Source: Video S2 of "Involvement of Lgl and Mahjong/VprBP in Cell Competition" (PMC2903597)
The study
The authors study Mahjong (VprBP), a protein that binds the tumour suppressor Lgl, in Drosophila wing discs and in cultured dog kidney epithelial cells (MDCK). They ask how cells lacking it behave next to normal cells.

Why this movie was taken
It is a second example of the knockdown condition. MDCK cells carrying tetracycline-inducible Mahjong shRNA were labelled with the green dye CMFDA, mixed 1:10 with unlabelled normal MDCK cells and cultured with tetracycline, which switches on the knockdown. Green marks the shRNA cells; unlabelled cells are seen only in the greyscale transmitted-light (phase-contrast-like) image. The text says EthD-1 (red), which enters cells with a damaged membrane, was added to monitor cell death; the caption does not mention it. Single field; the first frame shows green only and the last greyscale only. Images every 10 min for 60 h, fluorescence every 30 min; the exact delay after tetracycline addition is unclear. No clock or scale bar is visible in the supplied frames.

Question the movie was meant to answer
What happens over time to Mahjong-knockdown cells when they are surrounded by normal cells?

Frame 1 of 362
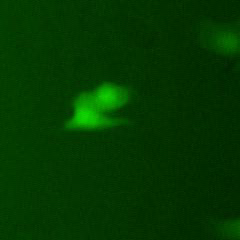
This is an MDCK kidney epithelial sheet in which scattered Mahjong-knockdown cells are surrounded by normal neighbours. MDCK cells normally spread on the substrate, join through E-cadherin junctions and polarise, with Lgl helping to define the basolateral side. Mahjong binds Lgl and, in other work, also acts as a substrate receptor for a CUL4 ubiquitin ligase (PMC3847654). Tetracycline switches on the shRNA, and Mahjong should then fall gradually as existing protein turns over. The 1:10 mix tests whether contact with normal cells changes the fate of the depleted cells, as in cell competition, though a mixed culture alone cannot separate this from an intrinsic defect.

At the start, the knockdown cells look alive: they hold CMFDA, which live-cell esterases and thiols trap in the cytoplasm. EthD-1 does not appear to be displayed, so dye retention and cell shape are the only signs of viability. A small central cluster contains at least two touching cells, probably sisters or cells that settled together. One is compact and rounded; the other is spread, with tapered extensions suggesting adhesion to the substrate. Rounding alone could mean incomplete spreading, mitosis or early detachment. Dimmer labelled cells lie at the field's edge. The normal cells are invisible without transmitted light, so contact with them cannot yet be judged.

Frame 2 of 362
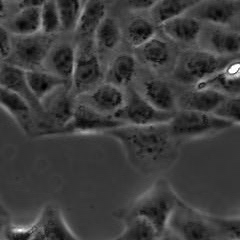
The transmitted-light view shows where the knockdown cells live: in an almost continuous MDCK sheet that still has a cell-free gap. The upper labelled cell lies within the sheet, touching unlabelled, presumably normal neighbours as well as its labelled partner. The lower one stretches along the free margin, with neighbours on one side and open substrate on the other. Its tapered extensions follow this edge, which may be under tension from a marginal actin cable, though actin is not labelled.

The earlier suggestion that the upper cell is rounded now looks wrong: it is flat and spread, and its compact dye signal probably reflects the thicker cytoplasm around the nucleus. Neither cell is visibly shrinking or leaving the sheet, so any effect of Mahjong loss has yet to show here. Nearby, a thin cell spreads a broad lamella into the gap toward the opposite sheet. Because the imaging channel changed, differences from the first frame cannot be read as movement.

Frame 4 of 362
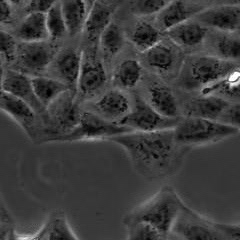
The sheet is quiet over these 20 minutes: the cells keep their neighbours and junctions, and none newly rounds up, divides or leaves the layer. Both margins of the gap shift together with the cells behind them, which is stage drift rather than migration. Allowing for it, the cell spreading into the gap has its lamella at nearly the same reach, so protrusion and retraction are probably close to balanced there.

Inside the cells there is more activity. The dark granules of the spreading cell and of its neighbour along the margin have regrouped, probably vesicles or other organelles carried along microtubules, so these cells look metabolically active.

The cells matched to the CMFDA signal stay flat and attached, with no sign yet of a response to Mahjong loss. Their identity is less secure than the earlier note implied, since this channel shows no dye and drift between frames could mismatch neighbours. A refractile rounded body in the sheet persists, perhaps a dying cell or debris.

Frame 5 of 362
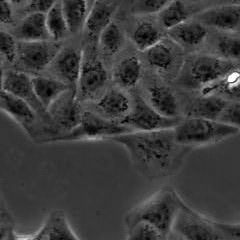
The sheet stays quiet over these 10 minutes: its cells keep their neighbours and junctions, the margin barely moves, and the lamella in the gap still stops short of the opposite sheet. Most of the activity is inside the cells. Dark granules shift around the nuclei, and in the marginal cell beside the spreading one they now leave a clearer oval that is probably the nucleus. This fits continuing organelle transport in living cells, though small focus changes could add to it.

The refractile body has a thin, bulb-ended process over the sheet, whose dark stalk now looks shorter or partly out of focus. It could be a rounded, loosely attached or dying cell with a retraction fibre, but one interval does not settle this, and nothing identifies it as a knockdown cell. No response to Mahjong loss is visible yet.

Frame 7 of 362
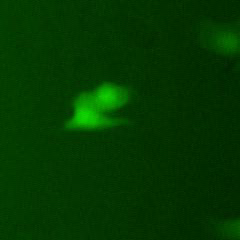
The sheet stays quiet, and the cells matched to the Mahjong knockdown are still flat and attached just before the channel switches. The dye image shown here is the first one repeated, so it gives no new information on CMFDA retention, movement or membrane integrity over this hour. It does allow a second look at who is who. The central cluster has a compact upper signal touching a lower cell drawn out along the free margin, and allowing for a small shift this fits the flat oval cell and the elongated marginal cell beneath it, which supports the earlier matching. In transmitted light their outlines and granules change little. The dye between them could belong to the oval cell's tail or to a third, overlapping cell.

The cell spreading into the gap lacks clear CMFDA, so it is presumably normal. The refractile body also shows no distinct dye signal, which makes it less likely to be an intact knockdown cell, although a dying one could have leaked its dye. With no change of shape visible, Mahjong may not yet be depleted enough, or competition may simply take longer.

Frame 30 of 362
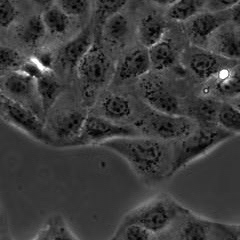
The sheet is still proliferating: one of its cells has just gone through mitosis, while the Mahjong-knockdown cells remain in place nearby. The dividing cell darkened and drew in its edges, rounded up between its neighbours, then elongated and split across a bright cleft into two dark daughters, all within about 40 minutes at the stated interval. Mitotic cells round through cortical actomyosin tension and osmotic pressure, and the cleft is probably where the contractile ring closed. This cell carried no clear CMFDA just before rounding, so it is presumably normal.

The knockdown pair still retained CMFDA about four hours in and stays flat, although its dye outline has become more triangular. Its boundary with the adjoining cell along the margin looks brighter and more ruffled, perhaps from junction remodelling or a focus change. At the gap, the spreading cell's lamella now reaches or nearly reaches the opposite sheet. After nearly five hours, elimination is not yet visible.

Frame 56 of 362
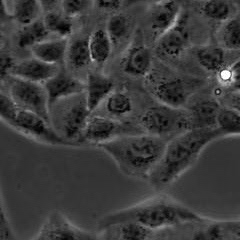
The normal cells around the knockdown pair have been reorganising by division and re-spreading, so the pair now sits against new neighbours but has not been eliminated. The earlier mitotic daughters no longer look dark and refractile; they have probably flattened into the polygonal cells there, rebuilding adhesion and junctions. Beside the pair, the large granular cell drew itself into a spindle and divided across a bright cleft about two hours ago, and its daughters have become a spindle-shaped and a triangular cell.

The triangular daughter's slanted border matches the edge of the CMFDA signal, so it is probably a normal cell in direct contact with the upper knockdown cell. That cell's perinuclear granules look slightly more compact, and its partner's body is shorter and rounder. This could be crowding, altered tension or early loss of spreading. Both retain dye and remain attached.

At the gap, the neighbour of the spreading cell has advanced alongside it toward the narrow bridge, yet the gap remains open on both sides.

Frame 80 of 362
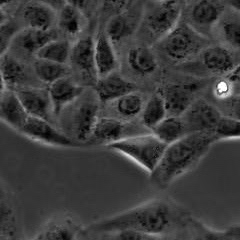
The normal cells keep proliferating around the Mahjong-knockdown pair, so its surroundings are remade without the pair being lost. A granular cell beside the pair drew in its edges and then split across a bright cleft within about 10 minutes, roughly an hour and a half ago. The cleft between its dark daughters has dulled as they begin to flatten and rebuild junctions. One daughter is now wedged against the upper knockdown cell, whose CMFDA signal ends there in a sharp, straight edge; the daughter lacks clear dye, so it is presumably normal and in direct contact.

In the last half hour, the unlabelled marginal cell beneath the pair has darkened and pulled in, its edges turning bright and taut. This is probably mitotic rounding, though contraction from weakened adhesion is possible.

Both knockdown cells still held CMFDA in the latest new dye image, about an hour earlier. The upper one keeps a round nucleus in broad, flat cytoplasm, which weakens the earlier suggestion that it was losing its spread. Crowding by normal neighbours alone has not yet expelled them.

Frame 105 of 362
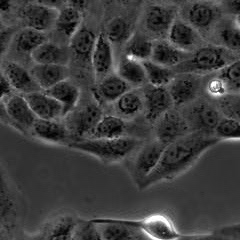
The sheet keeps growing by division of apparently normal cells, and the Mahjong-knockdown pair is held among them rather than eliminated. The contracted marginal cell rounded into a bright, refractile ball and split within about 30 minutes, so its pulling-in was mitosis rather than failed adhesion, and its dye-free daughters now line the free margin. Above the pair, three more cells divided within about an hour, each across a bright cleft; their dark daughters are re-flattening, and the remaining bright spot may be the midbody region of the last pair. The earlier daughters beside the pair have also spread out.

Both knockdown cells still held CMFDA in the latest new dye image, more than an hour earlier. Neighbours crowd the upper cell more closely, and the lower is more compact around its nucleus. This could be packing or early shape change from Mahjong loss, but neither is leaving the layer.

The bridge across the gap was lost as the marginal cell rounded, probably because rounding withdrew its share of the contact. About three hours later the opposite cell rounded within about 20 minutes, keeping thin, probably retraction-fibre attachments. It is likely entering mitosis, although detachment or death is possible.

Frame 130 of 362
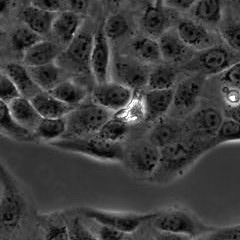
The upper Mahjong-knockdown cell is now being eliminated from among its normal neighbours, the first such loss here. Until shortly before, it lay flat with a round nucleus, and about an hour earlier it still held its CMFDA, so its membrane was probably intact. Within at most 20 minutes it collapsed into a shrunken, refractile body with bulging blebs, while surrounding cells stayed attached. This speed and blebbing suggest apoptosis, with actomyosin contraction pulling in the cortex, probably leading to extrusion. Necrosis is possible, because dye loss after the collapse has not been tested and EthD-1 is not separately displayed.

By the last frame a large bleb has shrunk and neighbours border the remnant closely, limiting any hole. Earlier crowding and contact with normal cells fit competition, but intrinsic failure is not excluded. The lower, granular knockdown cell remains attached.

Across the gap, the rounded cell split across a bright cleft into two daughters that have flattened again, so it was in mitosis rather than dying.

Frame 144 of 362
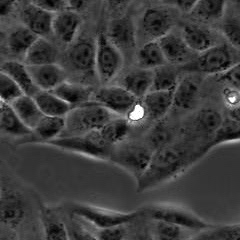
The upper Mahjong-knockdown cell has finished its collapse: its blebbing, irregular body has condensed into a small, highly refractile corpse, and most of this shrinkage was over within the first 40 minutes. Soon after the collapse the corpse held concentrated CMFDA. This confirms that the lost cell was labelled and, as most of its cytoplasm had not leaked out, favours apoptosis over primary necrosis. EthD-1 is not separately displayed, so it cannot help.

The surrounding cells have drawn in until their borders nearly meet at the corpse, with no lasting hole. In other MDCK sheets, neighbours close such sites with basal lamellipodia and partial actomyosin cables (PMC7810754), so they have probably sealed beneath the corpse and squeezed it upward, although its height is not resolved. It remains stuck to the sheet, neither shed nor clearly engulfed.

The lower knockdown cell stays attached and keeps its dye. Fainter label beneath the corpse may be its lamella entering the vacated space, or out-of-focus light.

At the gap, the broad leading lobe has narrowed to a point. Its flanks have drawn in to taut, concave edges, but the tip itself has advanced toward the opposite sheet, so this is polarised protrusion with lateral retraction, probably under marginal tension, rather than withdrawal.

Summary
In this MDCK sheet, a few tetracycline-treated Mahjong-knockdown cells live among normal cells that keep dividing and rebuilding their junctions. Mahjong protein itself is not shown, so depletion is assumed. For about 21 h the central knockdown pair stayed flat, attached and CMFDA-retaining. Dye-free neighbours divided around them at about 5 h (frame 30), 7 h (44), 12 h (71), 14 h (84) and, in three cells, 16–17 h (95–101), leaving the upper knockdown cell in a smaller, more tightly bordered space.

At about 21 h (between frames 126 and 128) that cell collapsed and blebbed within at most 20 minutes, fitting apoptosis. By frame 133 it was a dye-filled body, and by about 24 h (144) a condensed corpse with neighbours closed around it. The corpse later swelled a clear sphere and lost about two-thirds of its dye between frames 217 and 241, probably late membrane failure. The lower knockdown cell survived to about 52 h, then pulled in at frame 311, blebbed at 312 and condensed too. Both corpses still sat on a closed sheet at the end.

The 362 frames at 10 min fit the stated 60 h. Dye images are new only every 12 frames (2 h), each shown twice. EthD-1 is not separately displayed, so its absence means nothing.

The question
The movie answers it largely. Both followed Mahjong-knockdown cells, touching normal neighbours, lived for many hours and then died quickly inside an otherwise intact sheet, about 31 h apart. Their dye-filled corpses confirm their identity. Neighbours closed over their places, probably by extrusion, but apical exit was not resolved. Elimination was not complete: a dye-retaining flat cell at the field's edge was still present at the last dye image. The companion knockdown movie (S1) also shows several labelled cells condensing while one stays spread. In the no-tetracycline movie (S3) labelled cells stayed spread and rose from three to five, which argues against the dye alone as the cause. Without a pure-knockdown culture here, competition cannot be separated from intrinsic failure; other work from this field reports that Mahjong-knockdown cells die in a JNK-dependent way during competition with normal cells (PMC13382627).

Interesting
First, the two knockdown cells died about 31 h apart. The upper one began within the sheet and the lower at the free margin, and the lower died only after the nearby part of the gap had sealed (between frames 270 and 285). Less normal-cell contact may delay death; unequal knockdown is an alternative. Confidence is low (two cells). Test: score survival time against the fraction of border shared with normal cells, with Mahjong staining.

Second, normal cells divided repeatedly, but neither followed knockdown cell was seen to divide in about 21 and 52 h, whereas labelled cells without tetracycline increased. Mahjong loss could slow the cell cycle, as DCAF1/VprBP loss does in T cells (PMC4728445), making these cells less competitive before they die. Confidence is low, because few cells were followed. Test: FUCCI or EdU in pure and mixed cultures, with and without tetracycline.

Third, the early bridge across the gap failed as a marginal cell rounded for mitosis (frames 80–84), about three hours before the opposite cell rounded (104). A pointed lobe reached across again around frame 150, the contact widened, and one side of the gap then closed while the other stayed open to the end. Mitotic rounding may break a weak bridge. Confidence is high on the order, low on cause. Test: image labelled actin and E-cadherin, and compare bridges with and without a dividing cell at their tip.

